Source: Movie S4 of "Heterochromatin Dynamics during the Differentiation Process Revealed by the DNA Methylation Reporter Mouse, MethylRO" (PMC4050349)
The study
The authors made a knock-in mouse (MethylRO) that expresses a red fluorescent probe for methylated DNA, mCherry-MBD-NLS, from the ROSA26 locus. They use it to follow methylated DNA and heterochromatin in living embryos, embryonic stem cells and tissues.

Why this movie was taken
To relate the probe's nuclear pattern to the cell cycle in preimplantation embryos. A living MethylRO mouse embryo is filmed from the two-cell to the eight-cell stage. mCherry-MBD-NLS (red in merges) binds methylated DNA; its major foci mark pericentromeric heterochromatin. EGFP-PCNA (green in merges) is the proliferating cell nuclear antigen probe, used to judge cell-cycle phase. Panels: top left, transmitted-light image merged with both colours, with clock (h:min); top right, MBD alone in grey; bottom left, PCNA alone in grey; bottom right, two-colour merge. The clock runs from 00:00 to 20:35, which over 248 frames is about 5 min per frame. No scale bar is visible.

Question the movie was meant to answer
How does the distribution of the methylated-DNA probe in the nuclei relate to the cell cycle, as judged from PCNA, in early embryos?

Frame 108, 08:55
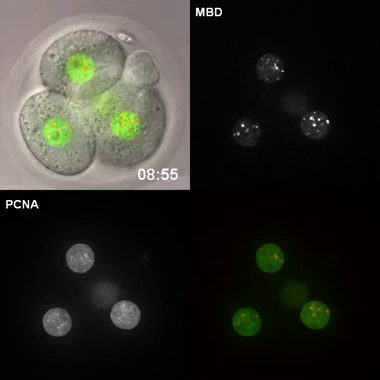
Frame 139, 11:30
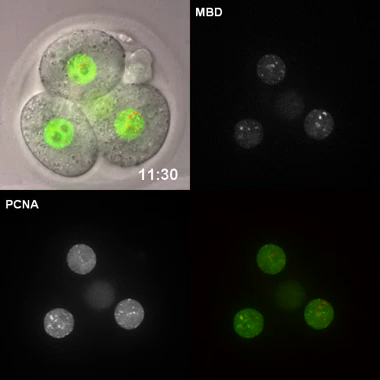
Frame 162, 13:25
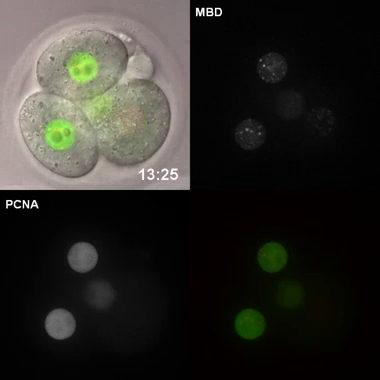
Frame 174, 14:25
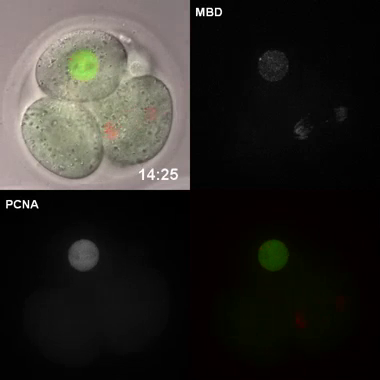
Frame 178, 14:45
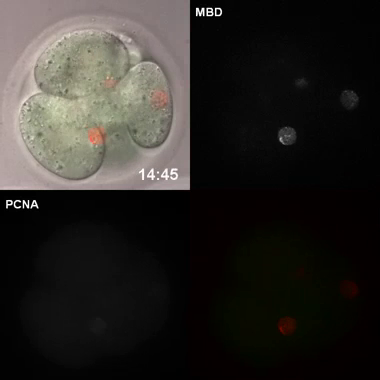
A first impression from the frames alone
Methylated-heterochromatin foci lose probe signal as their own replication wave passes, and recover only partly in G2. Seen: MBD foci dim in each nucleus in the order upper, lower-right, lower-left, the order in which coarse PCNA foci appear, and several coarse clamp foci coincide with MBD foci. Nucleoplasmic MBD barely changes, so bleaching is not a sufficient cause. After PCNA turns smooth, the lower-right foci partly return while the other two nuclei hardly recover. Established: replication makes hemimethylated CpG, a poor ligand for this class of domain. Inference: the probe may give a live readout of incomplete or delayed maintenance methylation at satellites. Loosened chromatin or competition from replication proteins would look similar.

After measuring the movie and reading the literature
Methylated-DNA spots fade during their own replication
In all three nuclei that could be measured in one living four-cell mouse embryo, the bright spots of a methylated-DNA probe lost about 70% of their signal late in S phase, before replication of that DNA had ended, although the paper dates the weakening to the next phase, G2; why they fade was not tested.

What was not tested comes first. Nothing here measures DNA methylation, and no methylation-independent satellite label was filmed with PCNA. Replication timing rests on three nuclei of one embryo. The test that would tie each spot's fading to its own replication came out null: within nuclei, the dimming rate did not follow PCNA level (3 of 3 nuclei). Five foci could be followed through PCNA arrival and all five dimmed, but that is few.

What is seen is nevertheless firm at the scale of the nucleus. In 3 of 3 in-focus four-cell nuclei, the methylated-DNA foci fell to 0.24-0.31 of their earlier signal (0.41-0.47 by two other measures), below anything in the preceding hours. They faded in the order in which the coarse PCNA pattern peaked, and 91-99% of the loss was over when that pattern had half gone. Nucleoplasmic signal stayed level, so bleaching is not the cause; PCNA foci were sharp in the same plane, so focus is not either.

In a second embryo, 3 of 3 nuclei dipped to 0.09-0.30 while the centromere marker CENP-C held, then partly returned. S phase was not marked there.

Recovery is uneven. In the PCNA embryo one nucleus rose clearly, one slightly and one not at all. In all three a second, abrupt loss followed in the last 10-20 minutes before nuclear breakdown. Two-cell nuclei in G2 kept bright foci until the last 5-10 minutes (2 of 2), so dim foci are not a general property of G2.

The paper reports overlap with PCNA in late S, but says foci 'started to weaken from the G2 phase'. Its Figure 5G already shows dimmer late-S foci, then skips to a later point (matched by eye). Its description fits the second loss. New here are the timing of the first loss, the uneven rebound and the separation of the two.

The cause is open. Opening of satellite chromatin or displacement of the probe is slightly favoured: the authors warn that the signal may reflect organisation, and the pre-breakdown loss needs no replication. Yet surviving foci do not broaden. Hemimethylation is plausible, since early embryos carry much hemimethylated satellite DNA, but the same study saw no significant drop across two-cell replication (PMC4304184). A 3D film with PCNA, the probe and a methylation-blind satellite label would decide.

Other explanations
1. Transient hemimethylation with slow remethylation (first reader's idea): about 30%. For: timing; partial return in 5 of 6 nuclei, one of them very slight; early embryos rich in hemimethylated satellite CpG (PMC4304184). Against: that paper saw no significant drop over two-cell replication and steady hemimethylation; upper nucleus does not recover; no measure of methylation; this probe's affinity for hemimethylated DNA not found in print in this session.
2. Focus or foci leaving the plane: about 8%. For: mmc4 upper-right nucleus near frame 70 drops with CENP-C, as focus loss should. Against: PCNA or CENP-C stays sharp in the six real dips.
3. Bleaching or scaling: about 2%. Against: flat nucleoplasm, staggered onset. In mmc4 the median does fall by 16-22% by G2, mostly after the trough.
4. G2-only weakening, as the paper says: rejected for these 3 nuclei, since 91-99% of the first loss precedes PCNA half-off; correct for the second loss.
Remainder: mixtures or unknown.

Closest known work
PMC4050349 (source, opened), nearest: same movie, reports PCNA overlap and cell-cycle loss of foci. New here: the first loss is in late S and nearly complete before PCNA ends; uneven rebound; a separate pre-breakdown loss; bright foci in two-cell G2.
PMC4304184 (opened, passages): major satellites over 50% hemimethylated after zygotic replication, high through cleavage; bulk, not live, no significant two-cell drop.
PMC5643148 (opened, passages): UHRF1 mainly cytoplasmic in preimplantation embryos; no such imaging.
PMC5511286 (opened, passages): zebrafish MBD reporter brightens in metaphase/anaphase; no S-phase dip in passages read.
PMC3641051 (opened, passages): yeast Swi6 leaves pericentromeres in mitosis and returns late in S; only a loose parallel, since the loss starts at mitosis.
PMC1208874, PMC7176288: abstract only. Yamazaki 2007 not found in the open set.

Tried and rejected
Rejected: bleaching, saturation (0-4 pixels per nucleus), duplicated frames, focus loss as the general cause, G2-only onset. Came out against my reading: focus-by-focus dimming rate versus PCNA, null in 3 of 3 nuclei at 5 and 15 min; recovery absent in the upper nucleus on all three metrics; dip depth depends on metric (0.24-0.31 versus 0.41-0.47). Not supported: measurable broadening of foci. Withdrawn from my first draft: '60-90%' as a single range, and yeast Swi6 as a close parallel. Not measured: eight-cell nuclei (movie ends in S) and the out-of-focus fourth nucleus.

